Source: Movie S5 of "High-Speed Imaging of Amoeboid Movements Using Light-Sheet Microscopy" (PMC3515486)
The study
The authors build a light-sheet microscope from the illumination optics of a confocal microscope, moving the light-sheet and detection objective instead of the specimen, and test it on living Amoeba proteus moving on glass.

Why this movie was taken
It is one of the time series from the new microscope. Untreated amoebae in KCM medium were stained with the lipophilic dye DiI (shown in white), which labels the plasmalemma, the layered cell surface membrane; the paper says the dye also accumulates in clusters on it. Single panel; each frame is probably a maximum projection of a Z-stack (the caption does not say). Typical settings: slices 2.48 µm apart, 40 slices/s, about 2.5 s per 100-slice stack, field roughly 200 by 230 µm; no scale bar. The printed clock runs from 0.000 to 2.268 "sec", 0.036 per frame; this does not fit the stated stack time, so the unit may really be minutes.

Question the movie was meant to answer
How do the cell outline, its protrusions and the labelled membrane change over time in a freely moving amoeba?

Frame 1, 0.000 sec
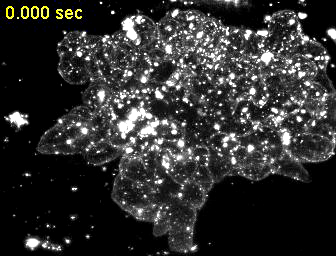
Amoeba proteus is a giant single cell that crawls by pushing out pseudopodia. In other work, an actin-myosin cortex beneath the plasmalemma contracts and raises internal pressure. Fluid endoplasm then streams into places where the cortex is weak or detached from the membrane, gels into stiffer ectoplasm at the tip, and liquefies again where the cell retracts. The membrane must keep pace, probably by unfolding its wrinkles and sliding forward more than by making new surface. DiI marks that membrane but neither actin nor the streaming cytoplasm, so the movie tests how surface and outline change while forces stay hidden.

At this moment the amoeba has no single leading front. Short, blunt lobes project around much of its margin, with a tapered one and a longer, square-ended one among them, a polypodial form with several potential directions of travel. DiI traces a thin, continuous rim around the lobes, and curved lines crossing the body are probably folds or overlapping lobes collapsed together by projection. Bright clusters crowd the central body while several lobes carry fewer, perhaps because their membrane is smoother or recently unfolded; some clusters could instead be endocytosed dye. One still frame cannot show which lobes are extending or retracting.

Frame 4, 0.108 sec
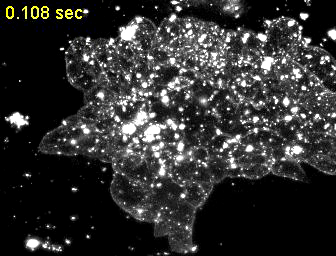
The amoeba is starting to favour one side. The broad lobes opposite the tapered pseudopodium swell outward and leave the field, while the rounded lobe above the tapered one draws in toward the body and the small lobe below it merges into a smoother margin. Debris on the glass stays put, so this is cell movement and not stage drift. Endoplasm is probably being squeezed from the contracting side into the expanding lobes, though DiI cannot show the stream.

The tips of the tapered lobe and the square-ended one hardly move, and the small lobe beside the latter becomes angular. These may be adhesion points being pulled taut. Large clusters near the advancing side shift outward with it, consistent with surface or its contents being carried forward.

Assuming the typical field size, edge shifts of roughly 5–8 µm would mean tens of µm/s if the clock is in seconds, but about 1 µm/s if in minutes, which is far more plausible for Amoeba proteus.

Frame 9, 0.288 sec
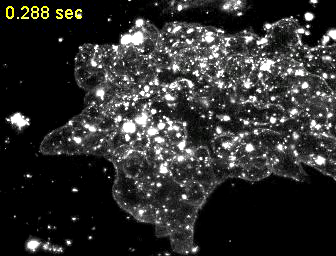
The amoeba keeps its polarity: the rounded rear lobe above the tapered pseudopodium draws in steadily, and the nearby upper margin also sinks toward the body. The tips of the tapered and square-ended lobes still hold their places, while the bay beside the square-ended one smooths into a taut concave arc. This strengthens the idea of anchored rear attachments under tension, with cortical contraction probably driving endoplasm forward.

Toward the front, clusters move at different rates. One large cluster travels steadily toward the advancing side, roughly 15 µm by the typical field size, or about 1.5 µm/s if the clock is in minutes, while two others nearby barely move. That refines my earlier note: only some clusters are carried forward. In other work on crawling A. proteus, membrane on both the upper and lower surfaces slid forward, slowest on the rear upper surface, while the gelled layer beneath stayed almost still (PMC9986612). The stationary clusters may therefore be stuck to the glass or held in gelled cytoplasm, more than simply lying on the lower membrane; the moving ones may ride membrane or streaming endoplasm, depths that projection superimposes. Lines running along the direction of travel persist between them, probably longitudinal membrane folds.

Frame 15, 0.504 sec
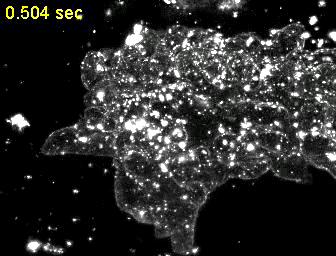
The amoeba is draining its tapered pseudopodium from the base, turning it into a narrow, trailing process. The upper flank of that pseudopodium collapses into small rounded folds near the body. Its two large DiI clusters slide roughly 4–6 µm bodyward (typical field size), while the tip gives only about 1 µm. Tip adhesion therefore probably persists as cortical contraction empties the lobe behind it, with surplus membrane buckling at the base. The square-ended lobe still holds, and the rounded rear lobe and upper margin keep sinking inward.

On the advancing side, the small pointed lobe on the lower margin broadens into a blunt one, and the notch ahead of it shifts forward, suggesting pressure is filling it. A wavy longitudinal line between the clusters smooths into an even arc, which fits a membrane fold being stretched, though rotation or a depth change would look similar. One large cluster there remains nearly fixed, so it is probably still held by the glass or by gelled cytoplasm.

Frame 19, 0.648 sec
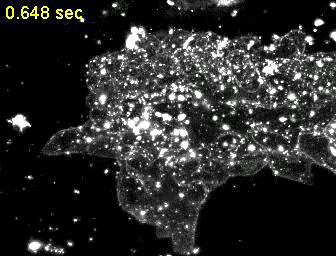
The amoeba keeps emptying its rear. The rounded rear lobe above the tapered pseudopodium sinks another 2–3 µm (typical field size) and its edge flattens and becomes more beaded. Contraction may be crowding clusters together as surplus plasmalemma crumples, but graininess here also changes between successive stacks, so this is weak evidence. The small folds at the tapered lobe's base shrink a little toward the body. Its two large clusters slide 3–4 µm bodyward while the tip barely moves, so tip attachment still outlasts drainage.

Several clusters in the middle of the body travel forward, yet large ones nearer the front stay almost fixed, which again suggests separate moving and anchored layers. The longitudinal line between them breaks into a row of dots, so the fold may be flattening or changing depth.

On the lower margin, the lobe I described as filling now ends in an angular corner that hardly advances. That favours a locally attached edge under tension over continued pressure-driven filling.

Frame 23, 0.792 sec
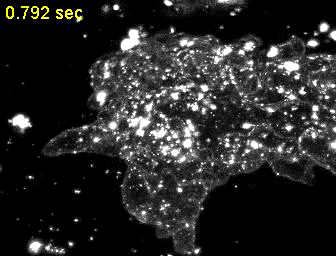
The amoeba keeps moving away from its rear while several contacts hold, so tension is probably growing between moving body and fixed tips. The base of the tapered pseudopodium creeps bodyward, its two clusters sliding about 4–5 µm (typical field size) as the tip stays put. The square-ended lobe now does something similar: its rear flank pulls in about 3 µm while its end holds, suggesting that cortical contraction is draining it too. On the rear margin a cluster-bearing knob stays nearly still as the membrane above it draws in.

Near the upper margin, the large cluster that had stayed in place since the start breaks away and moves forward about 14 µm. The motion comes as a burst: it is fastest around 0.72–0.76, about 2–3 µm/s if the clock is in minutes, then slower. A hold on the glass or in gelled cytoplasm has probably given way, so the anchored state I inferred was temporary. A large cluster near the lower margin moves only 1–2 µm forward. A scalloped line appears below the upper cluster's path, probably a fold or overlapping lobe edge.

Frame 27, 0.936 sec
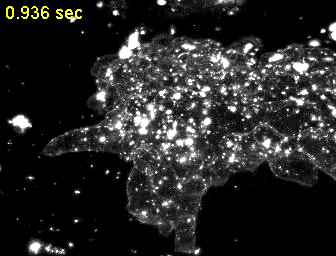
The amoeba now couples rear retraction to swelling near the front. The rear margin recedes around its stationary cluster-bearing knob, leaving it as a clearer bleb-like remnant beside a second small lobe, probably held by local adhesion. The tapered pseudopodium keeps draining from its base, and the square-ended lobe's rear flank pulls in about 3 µm (typical field size) while both tips hold.

Near the front, the angular lobe on the lower margin rounds out and its far edge advances about 4 µm. This corrects my earlier preference for an anchored edge: pressure-driven filling now fits better. Beside it, the large cluster that had hardly moved since the start slides forward 8–9 µm, about 1 µm/s if the clock is in minutes, so a second long-held cluster has come loose. On the opposite margin, a separate protruding lobe subsides as the neighbouring body bulges outward, so the two merge into one low dome, probably unfolding the membrane between them.

The large cluster near that margin slows to roughly 0.7 µm/s. Just below it, the neighbouring fold line stays put while smaller clusters seem to pass it faster, carried by streaming endoplasm or by sliding membrane.

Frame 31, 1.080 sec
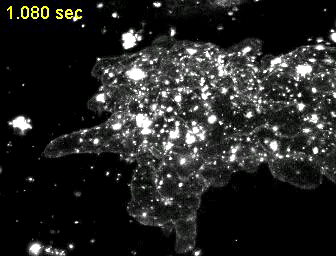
The amoeba keeps contracting its rear, and its surface cargo now separates from the glass. Of two large bright bodies touching at the upper rear margin, one stays outside while the other travels about 15 µm inward (typical field size), or roughly 1.7 µm/s if the clock is in minutes. The margin recedes only about 5 µm, so this body is not simply following the edge. It is probably carried over the upper membrane, although uptake into the cell would look the same in projection. The rear corner knob holds its place, leaving a straight, taut edge.

The tapered pseudopodium's tip rounds up, and its large cluster, which had slid bodyward since the start, turns and moves 4–5 µm back toward the tip. Drainage of this lobe has therefore paused and slightly reversed, although the tip itself does not advance.

Toward the front, the lower lobe rounds outward another 1–2 µm, which fits pressure-driven filling. The large cluster beside it keeps creeping forward, about 5 µm more, but at roughly half its previous pace.

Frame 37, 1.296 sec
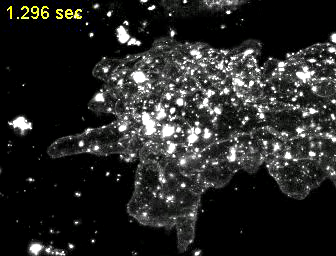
The amoeba's forward transport stalls briefly and then resumes, while growth shows mainly in the lower front lobe. Between about 1.08 and 1.19 most clusters in the middle and front of the body hardly progress; after that they move forward again. In the tapered pseudopodium, the large cluster keeps edging tipward during the stall and turns bodyward again as forward transport returns. The two ends may therefore compete for the same flow, a link this one episode only suggests.

The lower front lobe pushes out about 7 µm (typical field size), roughly 0.5 µm/s if the clock is in minutes. It narrows toward a blunt tip as small clusters appear in it, probably because internal pressure is opening a weak patch of cortex and drawing membrane in from its base. Just behind it, a long curved line becomes clearer along the lower body, perhaps an overlapping lobe edge or a fold under tension.

The large body carried inward earlier now moves only about 3 µm, so its transport was episodic. At the rear, the knob holds and the corner above rounds into a small lobe. The tapered pseudopodium's tip yields about 2 µm, so refilling was brief. The square-ended lobe's end narrows almost to a point while holding its position, fitting drainage behind a shrinking contact.

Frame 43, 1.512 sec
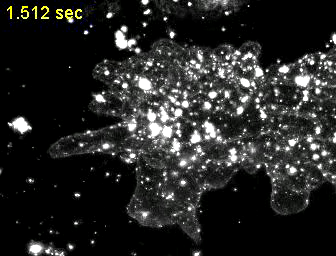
The amoeba puts much of its visible growth into the lower front lobe, which becomes a blunt, parallel-sided pseudopodium. Its tip advances about 10 µm (typical field size), mostly early in the interval, then slows. Pressure probably drove endoplasm through a weak patch of cortex, with the slowing perhaps marking gelation into ectoplasm. The tip's smooth DiI rim carries few large clusters, so surface is probably supplied by unfolding and sliding from the base.

The pointed process on the square-ended lobe holds at first, then its tip swings forward about 11 µm and shortens. This suggests its shrinking contact finally gave way under tension.

In the tapered pseudopodium, one cluster slides about 7 µm bodyward while another and the tip stay put, probably showing mobile and anchored surfaces side by side. Within the front body, a curved line closes into a rounded end and creeps forward roughly 5 µm, perhaps the outline of an overlapping lobe or a membrane fold.

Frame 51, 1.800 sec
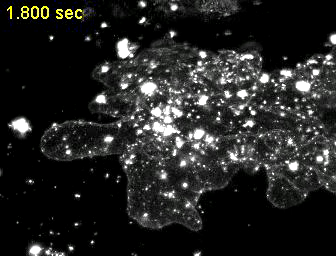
The amoeba reverses its internal transport and sends flow into its former trailing side. In the tapered pseudopodium the large cluster that had been sliding bodyward turns at about 1.6 and runs roughly 25 µm tipward (typical field size), at up to 3–4 µm/s if the clock is in minutes, while another enters behind it. The lobe thickens from about 16 to 28 µm, and its tip, long held in place, starts forward only at about 1.7, gaining 5–7 µm. Inflow thus comes before tip advance, as expected if pressure fills the lobe before its tip yields. The smooth rim suggests folded surface is being opened to cover the new volume. Streaming endoplasm could carry the clusters, but membrane at the front of moving A. proteus also slides at about 3 µm/s (PMC9986612), so their speed does not decide it.

In the middle and front of the body most clusters stop near 1.66 and then drift back toward the old rear. The lower front lobe retreats about 5 µm, and the large cluster near the upper front margin makes almost no forward progress. The square-ended lobe refills too: its concave flank bulges outward and its pointed process shortens into a blunt tip.

Probably cortical resistance dropped in the old rear lobes or contraction rose toward the front. The changes begin within a few seconds of each other, so their order does not separate these.

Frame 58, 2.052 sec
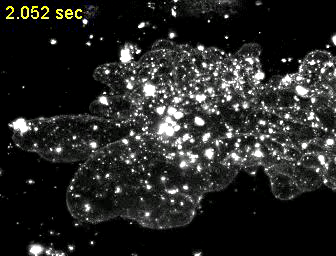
The amoeba has now largely reversed polarity, with its former trailing side providing the main growth. The concave flank of the square-ended lobe first bulges near the tapered pseudopodium's base. The bulge then spreads into a broad lobe advancing about 40 µm (typical field size), nearly 3 µm/s if the clock is in minutes, while the old pointed process is absorbed into a rounded margin. Pressure probably opened this sidewall by locally weakening or liquefying its cortex; its smooth rim and sparse clusters suggest membrane unfolded to cover the volume.

The tapered pseudopodium extends another 19 µm or so, at about 2 µm/s until its tip touches a stationary particle on the glass near 1.9, then more slowly. Its two large clusters stop moving tipward at about 1.87–1.91, just as the neighbouring sidewall surges. Contact and diversion of flow into the new lobe therefore coincide, and either could explain the slowing.

In the middle and front of the body most clusters drift toward the old rear, fastest until about 1.9, and the lower front lobe retreats about 5–6 µm. Together these strengthen the case for redirected endoplasm. The reversal is not uniform, though: the large cluster near the upper front margin moves only a few micrometres, and beside it an upper lobe at the old front bulges out 5–6 µm by about 1.87 before starting to sink.

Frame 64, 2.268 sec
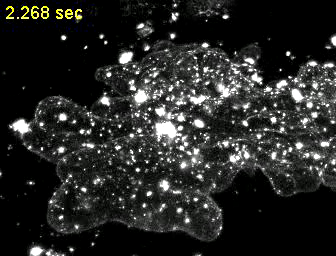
The amoeba keeps its reversed polarity but splits the new growth into several fronts. The broad lobe forks: its corner nearer the old front advances about 19 µm (typical field size) and the opposite corner about 13 µm, roughly 1–1.5 µm/s if the clock is in minutes. The margin between them hardly moves, perhaps held by stiffer cortex or adhesion.

Bright clusters line up between the central body and this lobe, then similar ones appear farther inside it, and clusters at the old front keep drifting rearward. Both fit endoplasm streaming in, although DiI still cannot exclude membrane flow. A large cluster group in the central body stays put, so transport remains selective.

In the tapered pseudopodium the edge beside the particle draws back about 7 µm, but a pointed corner still reaches the particle, so this part of the surface is probably stuck to it. Meanwhile the lobe's side bulges out some 13 µm into a rounded bud that a bright cluster enters. Continued filling suggests local hindrance or stiffening at the tip, so flow loss to the neighbouring lobe cannot fully explain its stall.

The upper lobe at the old front subsides by up to about 9 µm, probably as its contents drain.

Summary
*Amoeba proteus* is known from other work to move by cortical contraction, which drives endoplasm into places where the cortex yields (PMC9986612). Here DiI shows only the surface and its clusters, so these forces are inferred.

At 0.000 the cell is polypodial. By 0.108–0.504 it favours one side: broad lobes leave the field while the opposite margin draws in and the tapered pseudopodium thins behind a nearly fixed tip, probably adherent. Two large clusters near the front that had stayed put come loose between about 0.68 and 0.94. From 0.936 to 1.512 a lower front lobe fills into a blunt pseudopodium, and late in that period the square-ended lobe's process loses its hold.

Polarity turns at about 1.6–1.7. A cluster in the tapered pseudopodium reverses first and runs tipward, most clusters in the middle and front of the body then drift back toward the old rear, and only after that does the tapered tip advance. By 2.052 the square-ended lobe's flank has bulged into a broad new lobe, which forks by 2.268. Pressure-driven flow was probably redirected toward a weakened cortex, with folded membrane opening to cover the volume. Typical speeds of about 1–3 µm/s, with brief cluster runs up to 4 µm/s, assume typical field size and a clock in minutes.

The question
The movie answers it partly. The outline changes are clear. Lobes withdraw on one side (0.000–0.936), a lower front pseudopodium grows (0.936–1.512) and then retreats, and the former trailing lobes become the main visible growth (1.512–2.268). The visible outline shrinks by about a fifth up to roughly 1.3, then regains most of that. The membrane stays a continuous rim throughout, smooth and sparsely clustered on new lobes. Clusters move unequally: some travel while neighbours stay fixed, and fixed ones can suddenly let go.

How the membrane supplies this growth is not resolved. Projection superimposes upper surface, lower surface and interior, and clusters may be surface patches or endocytosed dye. The front leaves the field, so total area and whole-cell polarity cannot be measured, and the uncertain clock leaves speeds provisional.

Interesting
1. The trailing lobes are reused for growth, and the largest new lobe starts from a sidewall, not a tip (1.512–2.268). In the tapered lobe, inflow precedes tip advance by several seconds if the clock is in minutes. A lobe's role may depend on local cortical strength more than its history. The regrowth and its order are clear, the cause speculative. Imaging F-actin and myosin II with DiI, or locally inhibiting myosin, would test it.

2. A bright central group stays put while clusters around it drift toward the new lobes (1.66–2.268). This may separate streaming endoplasm or sliding membrane from gelled or attached layers. I am fairly sure of the selective motion, not of the layers. Individual Z-slices, a cytoplasmic tracer and a membrane-impermeant quencher of surface DiI would separate them.

3. The tapered pseudopodium slows on reaching a particle on the glass; later its edge draws back to a point still joined to the particle while its side buds outward (1.9–2.268). Contact may stick or stiffen the tip, but the neighbouring lobe surges at the same moment and this is one event, so confidence is low. Placing inert and adhesive beads before advancing tips, with unobstructed controls, would test it.

